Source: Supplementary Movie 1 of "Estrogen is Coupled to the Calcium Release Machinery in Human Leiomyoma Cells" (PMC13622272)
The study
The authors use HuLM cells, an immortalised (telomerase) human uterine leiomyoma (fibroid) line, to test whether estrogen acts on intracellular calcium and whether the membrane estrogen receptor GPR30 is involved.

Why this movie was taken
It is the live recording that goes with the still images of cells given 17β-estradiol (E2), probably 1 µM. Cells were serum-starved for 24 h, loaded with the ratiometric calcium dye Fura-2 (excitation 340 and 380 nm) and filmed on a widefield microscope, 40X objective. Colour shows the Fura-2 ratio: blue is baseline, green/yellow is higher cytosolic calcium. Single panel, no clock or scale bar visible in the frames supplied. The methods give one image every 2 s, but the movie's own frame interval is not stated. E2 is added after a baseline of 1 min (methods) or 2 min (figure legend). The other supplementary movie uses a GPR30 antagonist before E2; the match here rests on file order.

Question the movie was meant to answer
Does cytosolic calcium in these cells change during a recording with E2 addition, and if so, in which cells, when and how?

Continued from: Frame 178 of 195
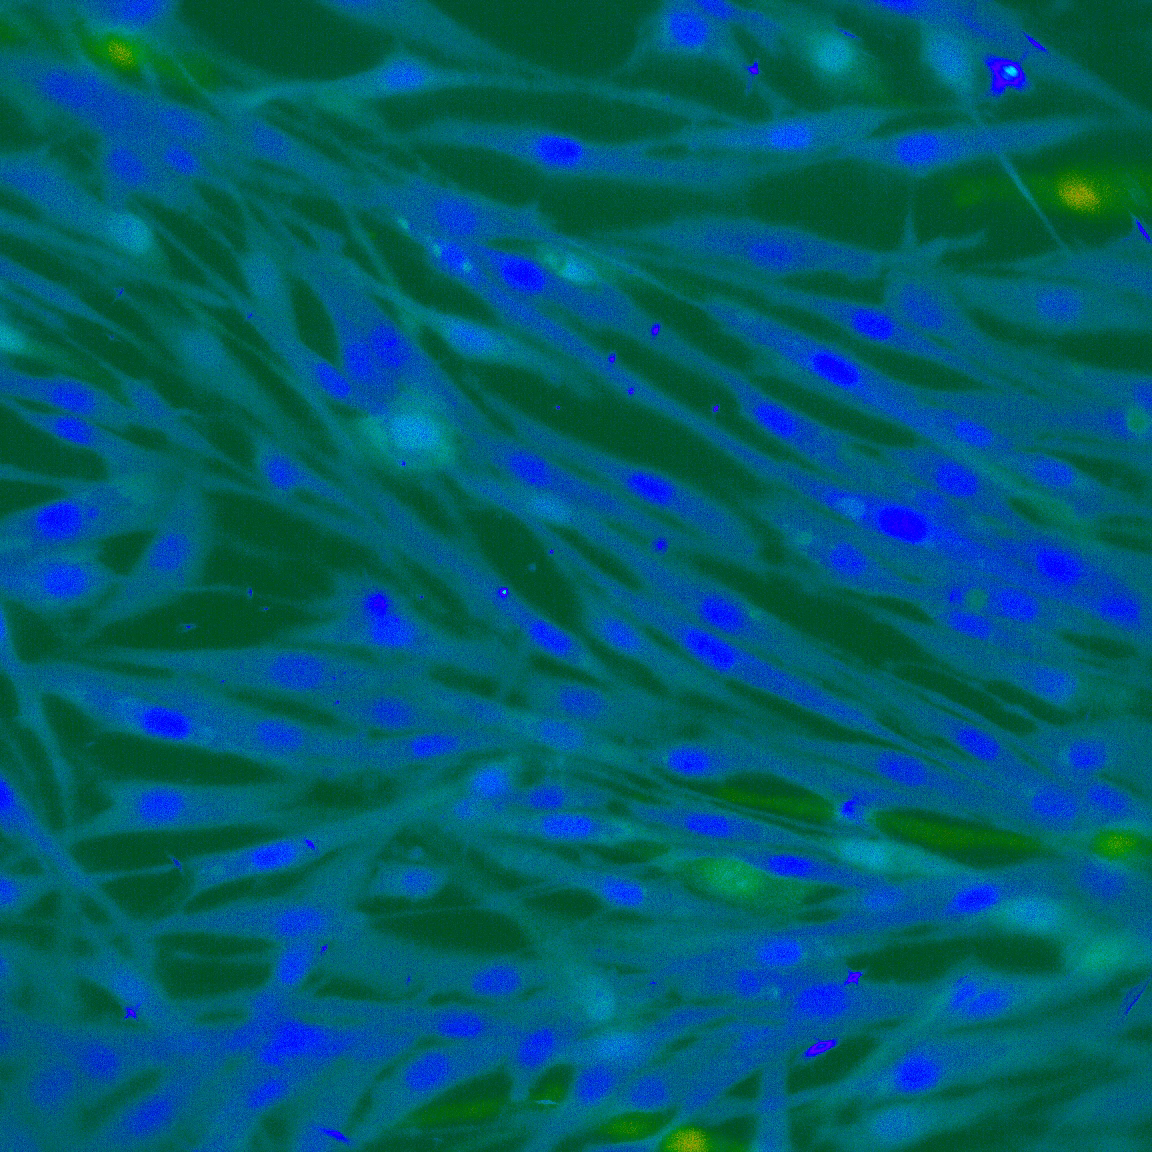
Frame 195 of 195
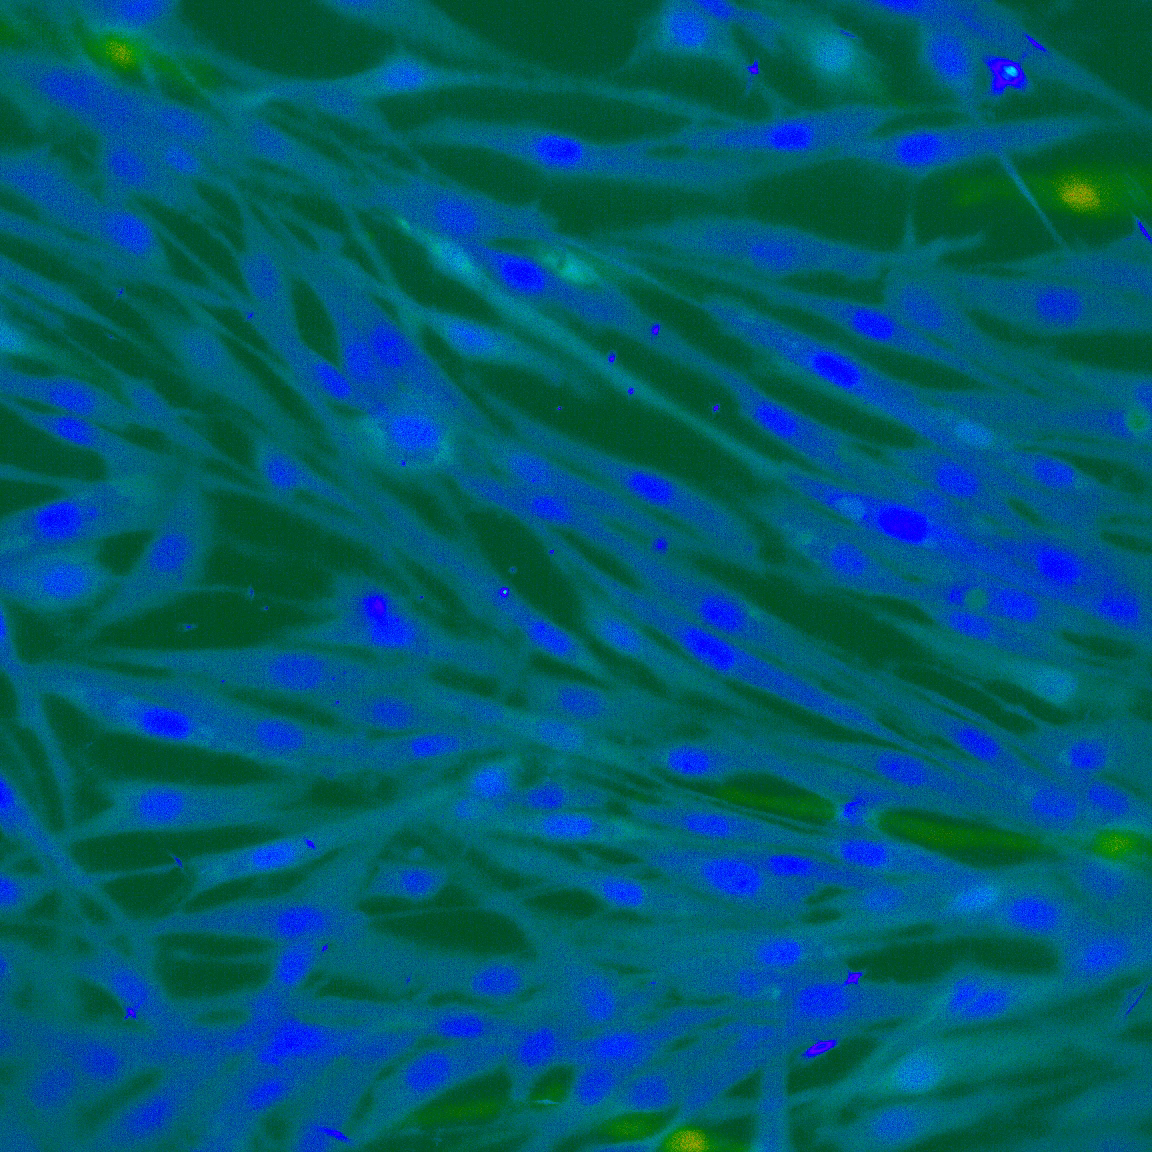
The late cluster recovers and single cells keep firing, so the recording ends in ongoing asynchronous activity above a mostly resting sheet. Below the dim spindle areas on the right, the larger cell fades smoothly from its peak at frame 177, is half recovered by about 182 and is near rest by 192. The cell bordering those areas and the two to the right clear more slowly, probably reflecting their own balance of release, entry and pumping. One of the two low cells among them rises modestly, mostly after about frame 189, as its neighbours recover, while the other stays low. This again argues against a fast wave, though a slower paracrine influence remains possible.

A central-bundle spindle cell has a raised long process by frame 186, and its body follows about four frames later. The process is easing by the end while the body is still raised, another case suiting regenerative spread along the cell.

The movie thus shows one near-synchronous rise, then uneven recovery and repeated single-cell transients, with the typical cell back at its starting level at the end. The timing fits estradiol, but without a vehicle or antagonist comparison here, neither estradiol nor GPR30 is proven as the cause.

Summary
These human fibroid cells keep resting cytosolic calcium low by pumping it outward and into the endoplasmic reticulum. Through frame 24, almost all show a steady low Fura-2 ratio, with no transient in any measured nucleus. At frame 25 about nine in ten rise together within one frame, and most late cells join at frame 26. The rise was probably store release through IP3 receptors, though membrane entry could contribute. Calcium then falls at cell-specific rates, as expected if pumps overtake a waning source; the typical nucleus is half recovered by frame 37. From just after frame 41, cells fire again in staggered transients, often rising within a few frames and falling by half over roughly five to ten, though some last much longer. Firing is densest between about frames 48 and 82, holding the typical cell at a sixth to a fifth of its first rise; later, fewer cells fire at a time and the sheet regains its starting level by about frame 121. At 2 s per frame, the shared rise would come at about 48 s and the end near 6.5 min, but the interval is unconfirmed.

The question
The movie clearly shows that cytosolic calcium changes, but only partly answers whether estradiol causes it. Frames 24–26 show the near-synchronous rise in most cells, with a minority delayed; frames 34–41 show uneven recovery; frames 42–195 show repeated, mostly unsynchronised transients. A few cells are high from frame 1 and barely respond, so they should not count as responders. The addition is unmarked. The sheet loses focus at frame 25 and regains it at 118–121, but empty gaps keep their ratio, so background does not explain the jump. Nuclei reading below cytoplasm at rest and above it at the peak largely follow dye brightness, so they do not establish a nuclear calcium difference. The study's other movie, probably the GPR30-antagonist one, shows no shared rise and almost no transients, even though floating material shifts at about frame 31 as if fluid were added. That makes mechanical stimulation less likely, but it is a different, sparser field matched only by file order, with no vehicle control. Whether GPR30 itself responds to estradiol is disputed in other cells (PMC10650109), and the calcium source is untested here.

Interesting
First, single cells keep firing long after the shared rise, whereas the 24-frame baseline was quiet. This could mean persistent IP3 signalling with store refilling. I am confident of the firing but not its cause; longer baselines, vehicle, calcium-free medium and phospholipase C or store-pump inhibitors would help.

Second, some cells rise first in a process and reach the nucleus or body about three or four frames later (frames 53–56, 59–62, 186–190). Processes may hold clustered receptors or release sites, with regenerative release carrying the signal inward. I am fairly sure of the order in these three cells; a fourth, near frame 171, has a lead of a frame or less and is weak evidence. Faster confocal imaging and local agonist or IP3 uncaging would test it.

Third, an end-to-end pair fires close together twice (frames 62–68 and 145–155, in opposite orders), and a late cluster (frames 171–178) fires while cells among it stay low. Across the sheet, immediate neighbours fire together more often than when cell positions are shuffled (9 pairs against about 3), but more distant cells do not clearly do so. Most of those pairs come while the sheet is out of focus, so overlapping light may contribute. Selective gap-junction or ATP signalling is plausible; in-focus recordings, gap-junction blockers and apyrase would distinguish these.

